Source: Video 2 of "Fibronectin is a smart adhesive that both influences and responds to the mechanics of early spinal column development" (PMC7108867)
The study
The authors examine how the extracellular matrix protein Fibronectin, which lies between the neural tube (NT) and the presomitic mesoderm (PSM) on either side of it, relates to tissue shape and mechanics in the zebrafish tailbud. They use mutants, a computer model and live imaging.

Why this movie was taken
To follow marked patches of matrix in live embryos. Transgenic embryos, not described as mutant, make Fibronectin 1a fused to mKikGR after heat shock. Green is unconverted Fibronectin matrix; red is matrix photoconverted with a 405 nm laser in spots about 25-35 µm wide, at the 12-somite stage. Top panel: spots at the interface between PSM and neural tube (PSM|NT). Bottom panel: spots at the interface between PSM and epidermis (PSM|E). Confocal dorsal views, anterior to the top, so left-right is the medial-lateral axis. Images every 15 min, 0 to 105 min; the file has more frames than time points. Scale bars 20 µm.

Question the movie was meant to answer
What happens to the marked matrix over time at each interface, and is it the same at both?

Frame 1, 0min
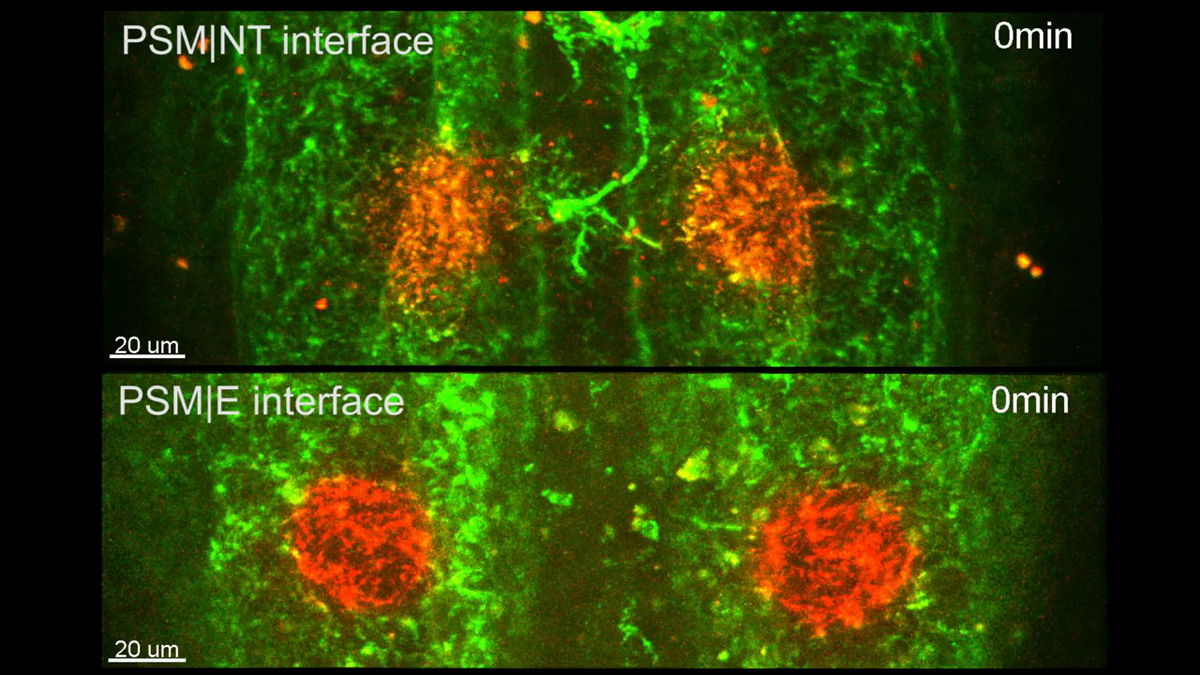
Fibronectin matrix coats the presomitic mesoderm, separating it from the neural tube medially and the epidermis on its dorsal surface. In vertebrate embryos generally, cells secrete Fibronectin as soluble dimers, and integrins, mainly α5β1 in this tissue, pull on it through the actin cytoskeleton so that it assembles into fibrils. The matrix can therefore bind neighbouring tissues together, and it can also be moved or remodelled by the cells attached to it. Because mKikGR photoconversion is irreversible, each converted spot marks a cohort of Fibronectin already in place. Its later position and shape will report whether matrix is carried, deformed or dispersed as the tailbud tissues converge and elongate.

At 0 min both interfaces carry a left-right pair of marked patches within a mesh of unconverted Fibronectin. Against the epidermis, the patches are compact and nearly round, with dense converted fibrils, as expected of a sheet marked face-on. Against the neural tube, they are more granular, with ragged edges and the left one longer along the anterior-posterior axis. Converted and unconverted signal overlap there, probably from incomplete conversion or matrix stacked in depth on a steeper interface. These differences are starting conditions, not yet evidence of remodelling.

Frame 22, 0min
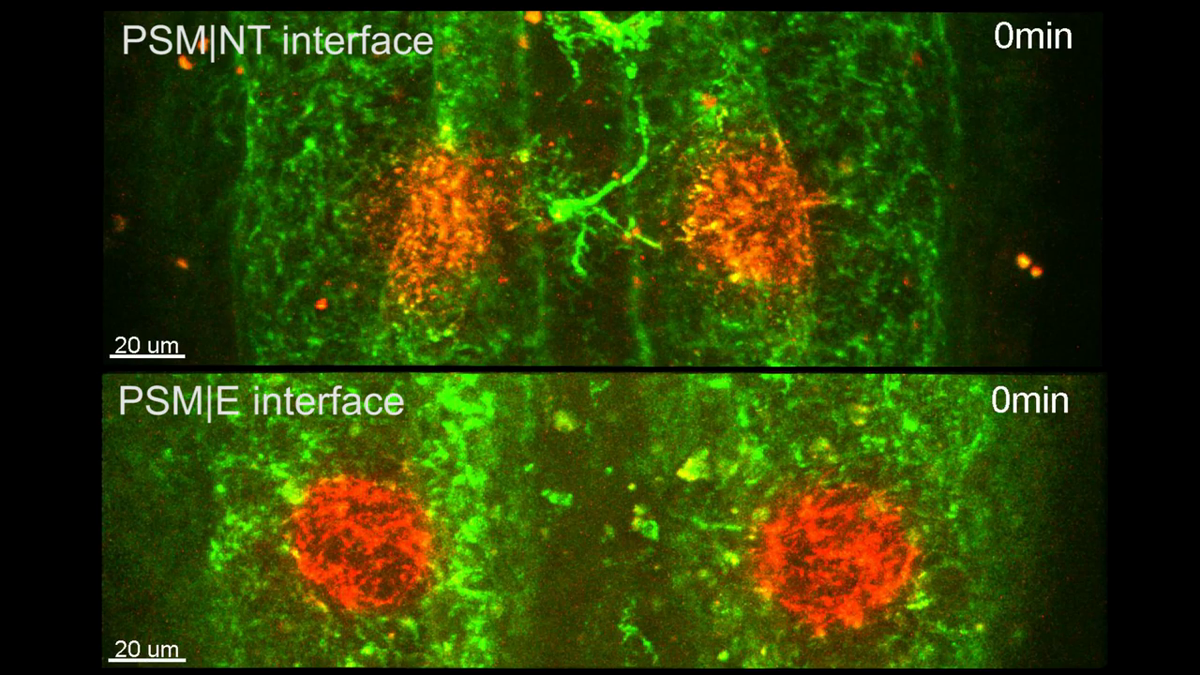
The Fibronectin matrix has had no biological time to change: the clock still reads 0 min, and both pairs of marked patches keep the same fibrils, outlines and positions, as does the unconverted mesh around them. These are repeats of the first time point, so the stillness says nothing about whether the matrix is stable or slow to turn over.

The held view does fix a useful baseline. The marked matrix beside the neural tube starts with its left and right patches roughly 82 µm apart, centre to centre, and the patches beneath the epidermis start roughly 121 µm apart. If cells carry matrix medially as the tissues converge, each pair should draw together. If matrix is instead remodelled in place, the patches should change shape or texture without closing that distance.

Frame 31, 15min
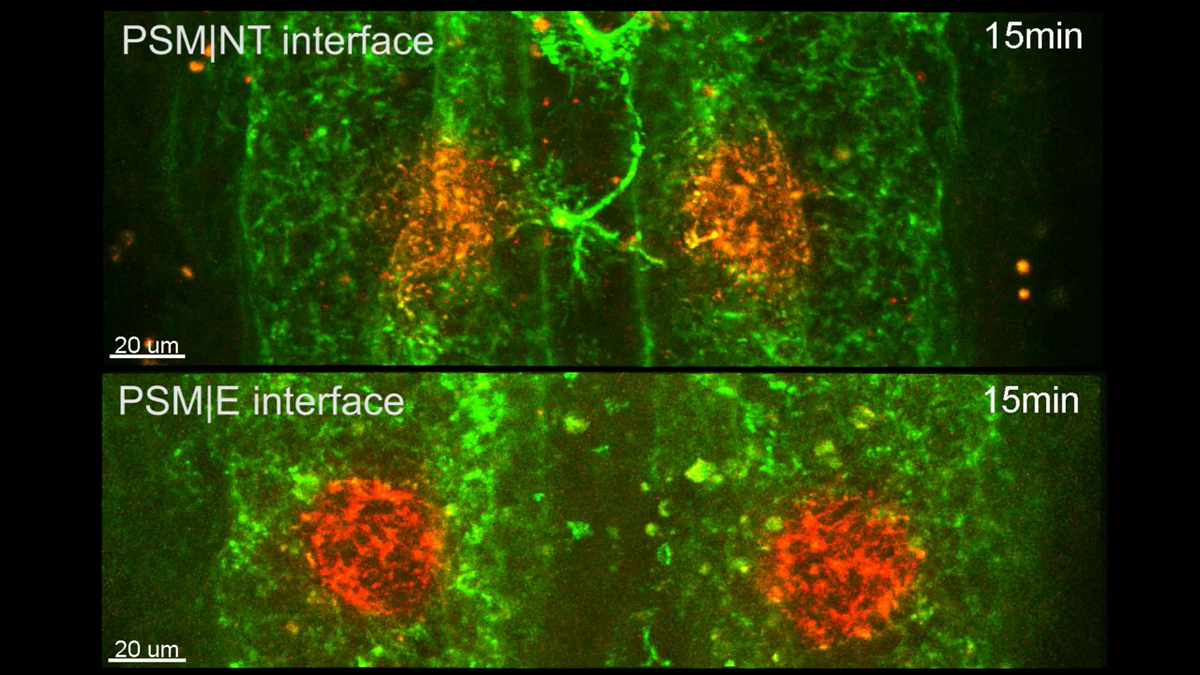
The Fibronectin matrix is beginning to reorganise within the marked patches at both interfaces. Beneath the epidermis, the nearly uniform converted discs open into a coarser net of strands with dark gaps, and the left one becomes more angular. Beside the neural tube, the converted signal thins and resolves into separate short fibrils, including a thick strand at the medial edge of the right patch. Cells probably pull on the fibrils through integrins and bundle them, although bleaching or a slight focus change could contribute to the thinning.

The fibrils also begin to move. Partners draw together by about 2 µm beside the neural tube and 2.5 µm beneath the epidermis, on top of a shared sideways drift in the epidermis-level embryo. Matrix is therefore carried medially at both interfaces, with no clear difference yet. Along the body axis, the patches beside the neural tube slip 2-3 µm anteriorly, while the midline cable and the thick strand at the medial edge move 2-3 µm posteriorly. Mesoderm and midline tissue are probably sliding past each other across this boundary.

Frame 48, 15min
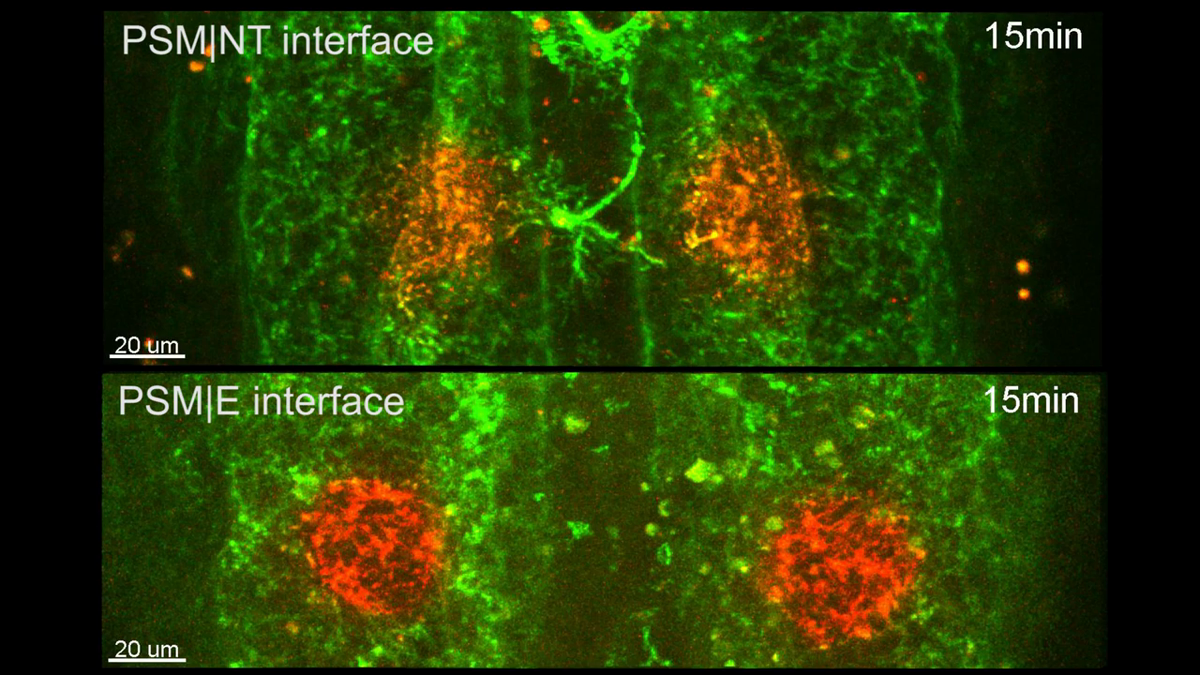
The Fibronectin matrix has had no further time to move or remodel. The clock still reads 15 min, and every converted strand, patch outline and unconverted fibril at both interfaces is where it was, so this is the same time point held on screen. The stillness is no evidence that the matrix has stabilised after its early opening into strands.

The 15 min state does leave a testable question. If cells are bundling fibrils through integrin-based pulling, the dark gaps in the subepidermal net should widen or the strands thicken by 30 min. If the coarser look came mainly from focus or bleaching, it need not progress. Beside the neural tube, the marked fibrils still lie along both flanks of the midline, so a medial shift relative to the unconverted matrix there would separate tissue convergence from whole-embryo drift.

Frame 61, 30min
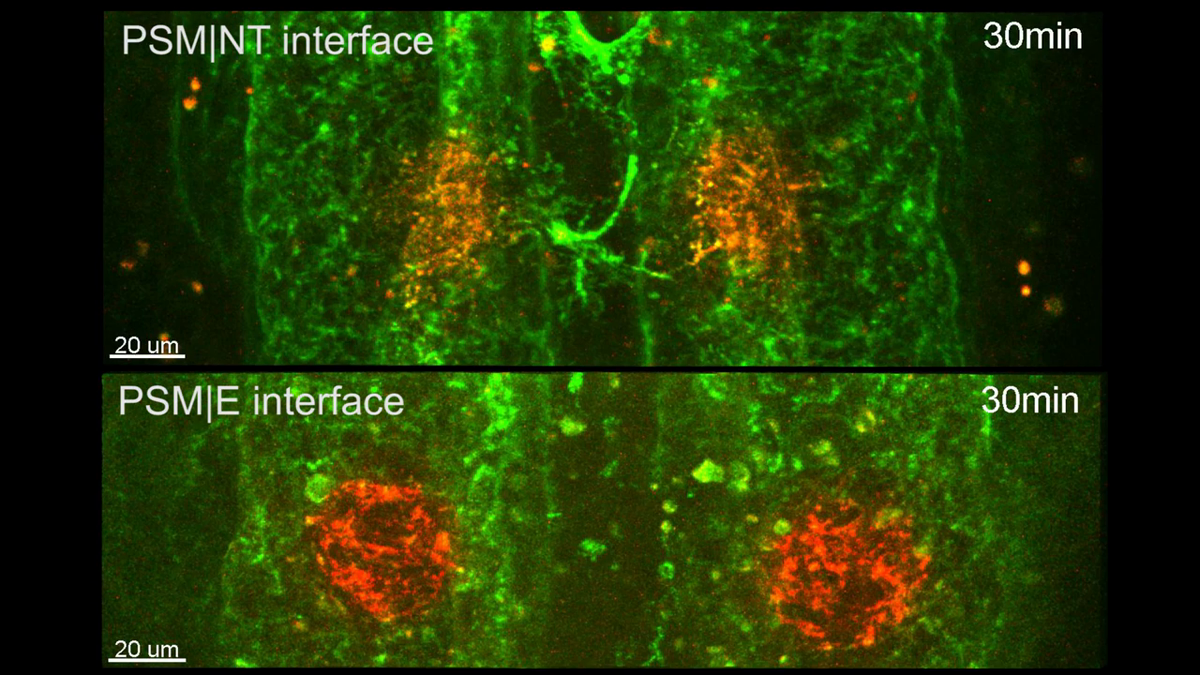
The Fibronectin matrix beneath the epidermis keeps coarsening. In the left patch, a large oval gap opens in the anterior half, bounded by thicker strands, and in the right patch a gap widens posteriorly. This progression favours the earlier idea that cells gather fibrils into bundles through integrin-based pulling, although part of each sheet curving out of focus could also leave gaps. Both patches shift the same way, but the left moves nearly 3 µm and the right only about 1 µm, so beneath the drift the partners close by nearly 2 µm.

Beside the neural tube, the fibrils draw together by about 1 µm, and each patch narrows across the body by 2-3 µm since the last time point. The narrowing is not only fading: lateral fibrils have moved medially further than medial ones, so the marked matrix is being compressed. Narrowing, rather than faster travel, is the first difference between interfaces. The branched midline cable moves a further 5-7 µm posteriorly while the patches move 1-2 µm anteriorly, and its anterior stretch becomes thin and beaded.

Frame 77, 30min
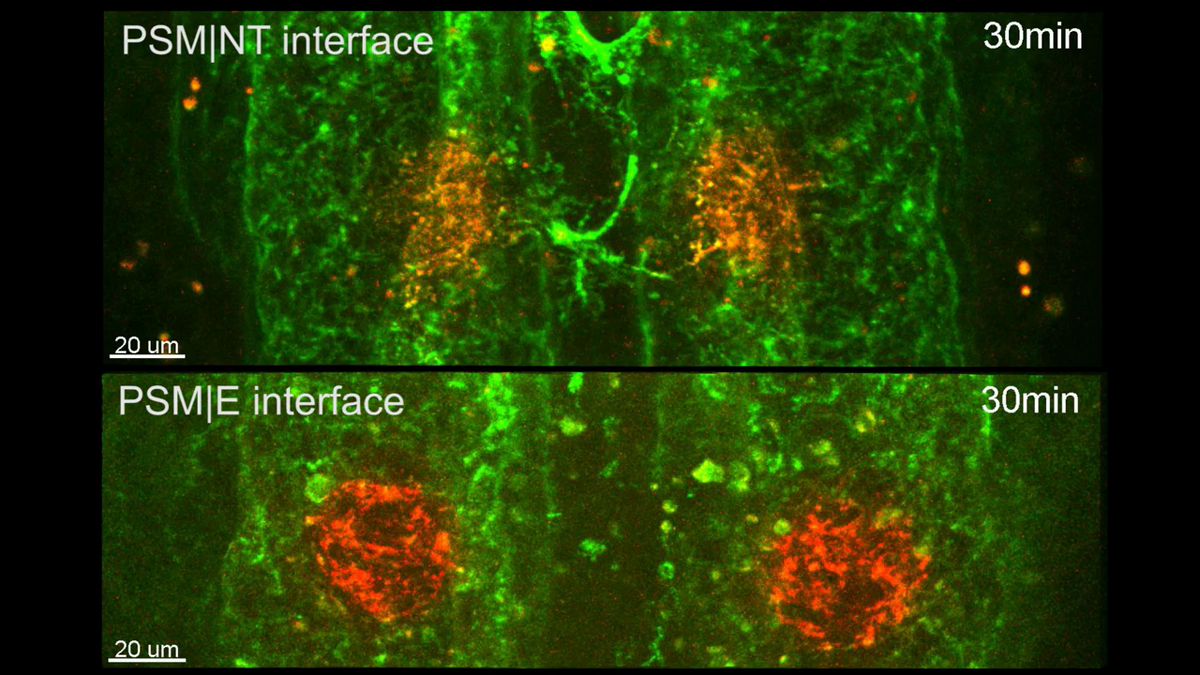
The Fibronectin matrix has had no further time to change: the clock still reads 30 min, and the converted strands, gaps and unconverted fibrils at both interfaces are unchanged. This held time point therefore doesn't show that remodelling has paused or that matrix beside the neural tube has stopped moving.

The gaps within the subepidermal patches do add one clue. They are mostly dark, with little unconverted Fibronectin filling them, so abundant new tagged matrix has not visibly been assembled there since conversion. That fits cells rearranging existing fibrils more than replacing them, although the heat-shock supply of tagged protein may be declining and untagged Fibronectin would be invisible.

For later comparison, the patch centres now lie roughly 77 µm apart beside the neural tube and 118 µm apart beneath the epidermis. Because losing lateral signal also shifts a patch's centre medially, movement of the fibrils themselves will be the better test of transport.

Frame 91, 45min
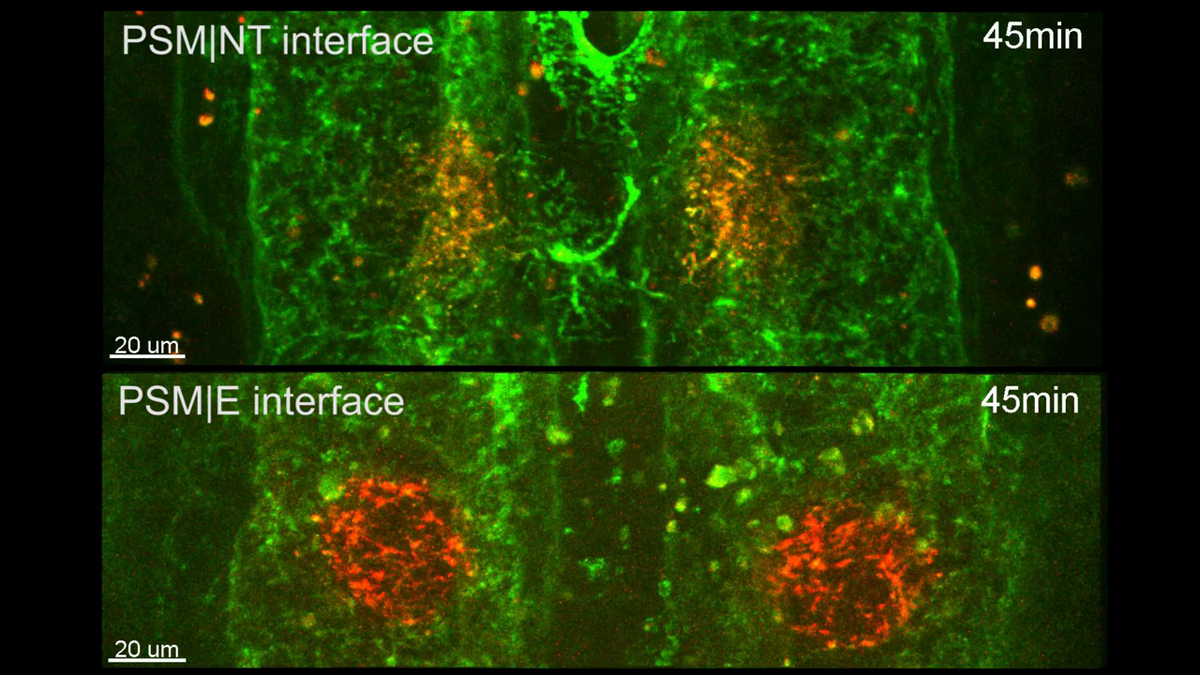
The Fibronectin matrix is being carried medially at both interfaces at about the same rate. Beside the neural tube, fibrils from the two sides approach by nearly 2 µm while the unconverted midline cable keeps its lateral position, and matrix in the lateral mesoderm closes by a similar amount. Converging mesoderm cells probably carry the matrix with them through their integrins. The patches' outer medial edges hardly advance. Instead, lateral fibrils move further than medial ones and lateral signal fades, so each patch narrows to about 15-20 µm and the distance between centres falls to roughly 74 µm.

The thick strand at the right patch's medial edge breaks into thinner, beaded pieces and has slid about 9 µm posteriorly since the start, while the rest of the patch has moved about 7 µm anteriorly. Shear between mesoderm and midline tissue may be pulling it from the patch, although turnover or loss of focus could also thin it.

Beneath the epidermis, the partners also approach by nearly 2 µm, but the patches stay broad. The right patch's posterior gap becomes a clearer oval, but the left patch's strands look finer and its gap doesn't widen, so steady bundling is less secure.

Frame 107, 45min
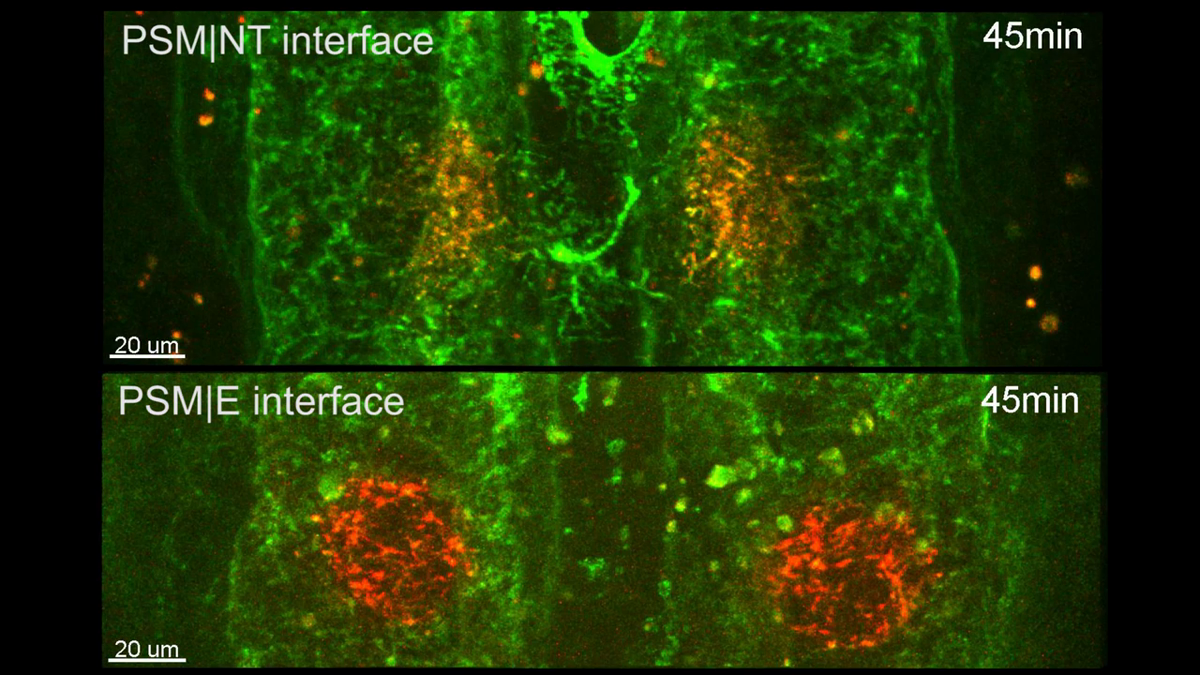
The Fibronectin matrix has had no further time to move or remodel. The clock still reads 45 min, and the converted fibrils, the gaps beneath the epidermis and the unconverted midline cable are all unchanged, so this is no sign that medial movement has stalled.

Taken together so far, the centres of the marked matrix have closed by about 8 of 82 µm beside the neural tube and 4 of 121 µm beneath the epidermis. Fibril movement tells a more even story: about 5 and 6 µm respectively. The matrix is therefore being drawn medially at both interfaces, and much of the apparent difference comes from how the patches change. Those beside the neural tube have shortened mediolaterally by roughly 15%, while those beneath the epidermis have not.

A few fine strands also reach from the left patch beside the neural tube toward the midline cable. They could mechanically link matrix across the midline, but a still view cannot show whether they carry tension. Matrix in the lateral mesoderm has closed by about 7 µm as well, which points to whole-tissue convergence as the likelier driver.

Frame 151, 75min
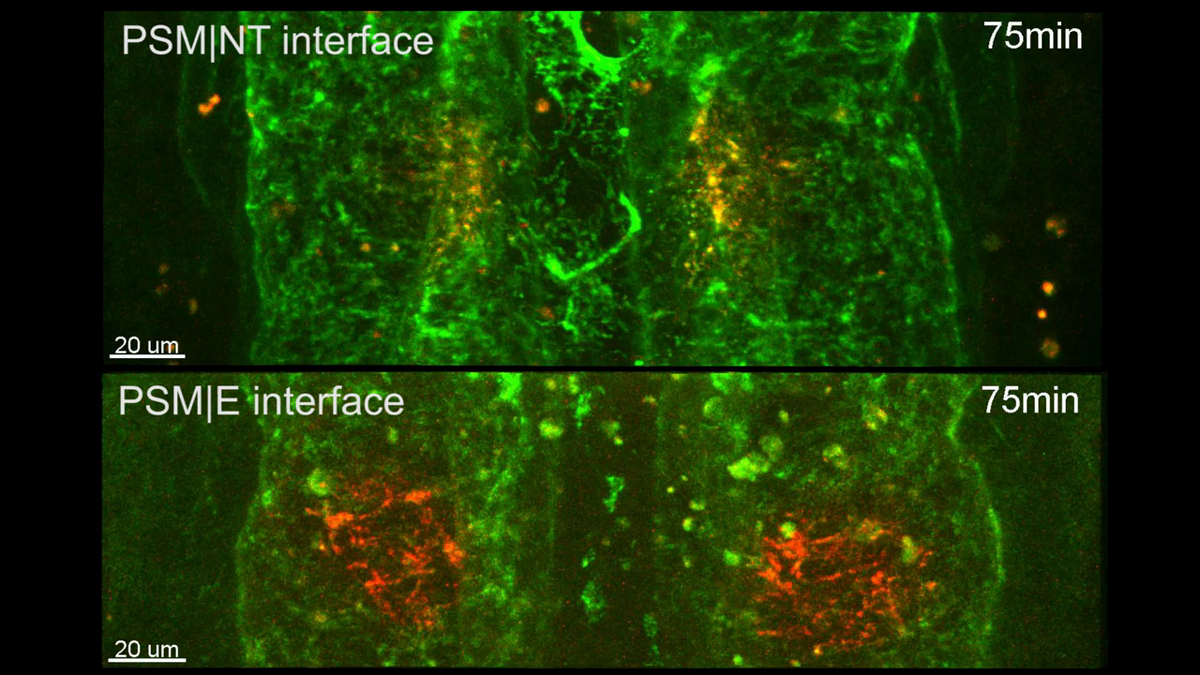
The Fibronectin matrix beside the neural tube is concentrating into narrow bands along its flanks. By 75 min the right patch has lost most of its lateral fibrils and become a bright column elongated along the anterior-posterior axis, while the left is slimmer, with faint transverse streaks laterally. The patch centres now lie about 69-70 µm apart, mostly because the lateral sides thin: the medial edges barely move and fibrils approach by only 2.4 µm in these 30 min. Lateral turnover, loss of focus or packing against the neural tube could each contribute. Matrix in the lateral mesoderm closes by only about 1 µm. Unconverted matrix also thickens into an L-shaped cable beside the left flank, posterior to the patch. The patches keep slipping anteriorly, by about 4 µm.

Beneath the epidermis, the fibrils travel further, closing by about 5 µm and bringing the centres to roughly 112 µm, while both patches stay broad. Their nets become sparse, with many right-hand strands running mediolaterally. The right patch's posterior oval gap has become less distinct, so it was transient, while a thinly bounded gap persists on the left. Cells are rearranging this matrix, but it is also carried medially.

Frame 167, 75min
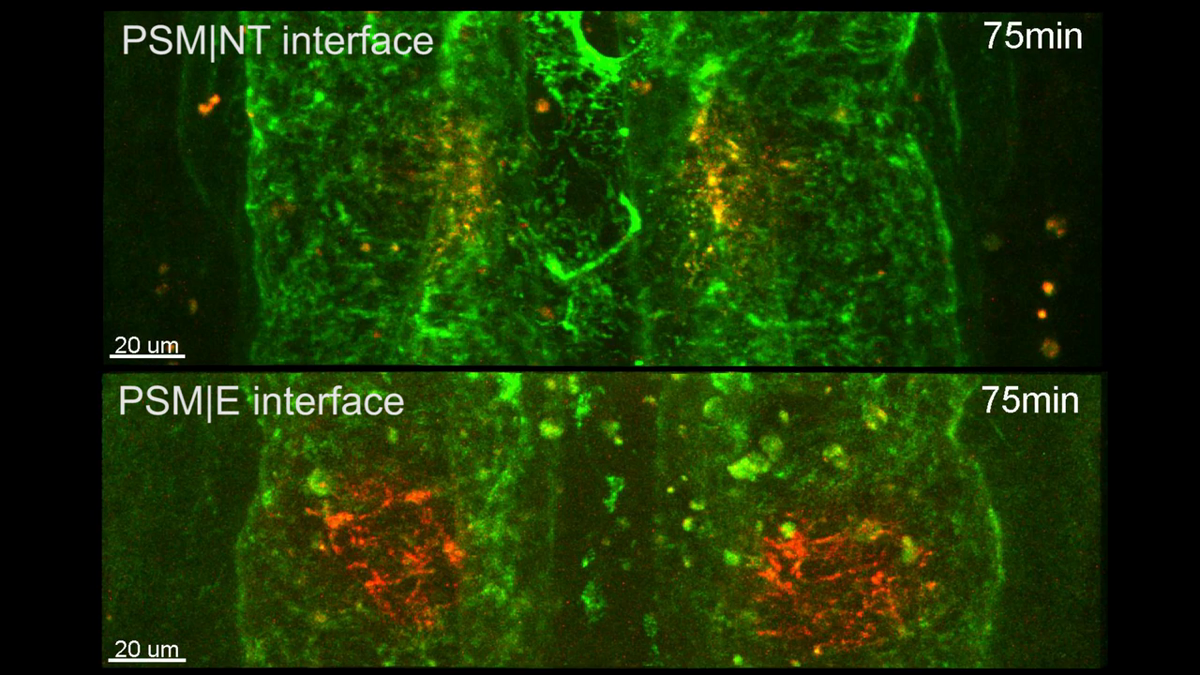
The Fibronectin matrix has had no further time to move or remodel: the clock still reads 75 min, and the bands beside the neural tube, the sparse nets beneath the epidermis and the unconverted midline cable are unchanged. This is a held time point, not evidence that the matrix has settled.

The fibrils have now closed by about 7 of 82 µm beside the neural tube and 10-12 of 121 µm beneath the epidermis, close to 9-10% at each. What differs is shape: beside the neural tube the patches have narrowed to roughly 12-15 µm, against about 30 µm beneath the epidermis. A further explanation for the narrow bands is that the mesoderm-neural tube boundary is steepening, so that a sheet of matrix is seen more edge-on; transverse sections of a fixed embryo from this study show that boundary slanting over the mesoderm. If cells are instead packing matrix medially, the medial edges should advance by 90 min. Lateral turnover alone would thin the bands without that advance.

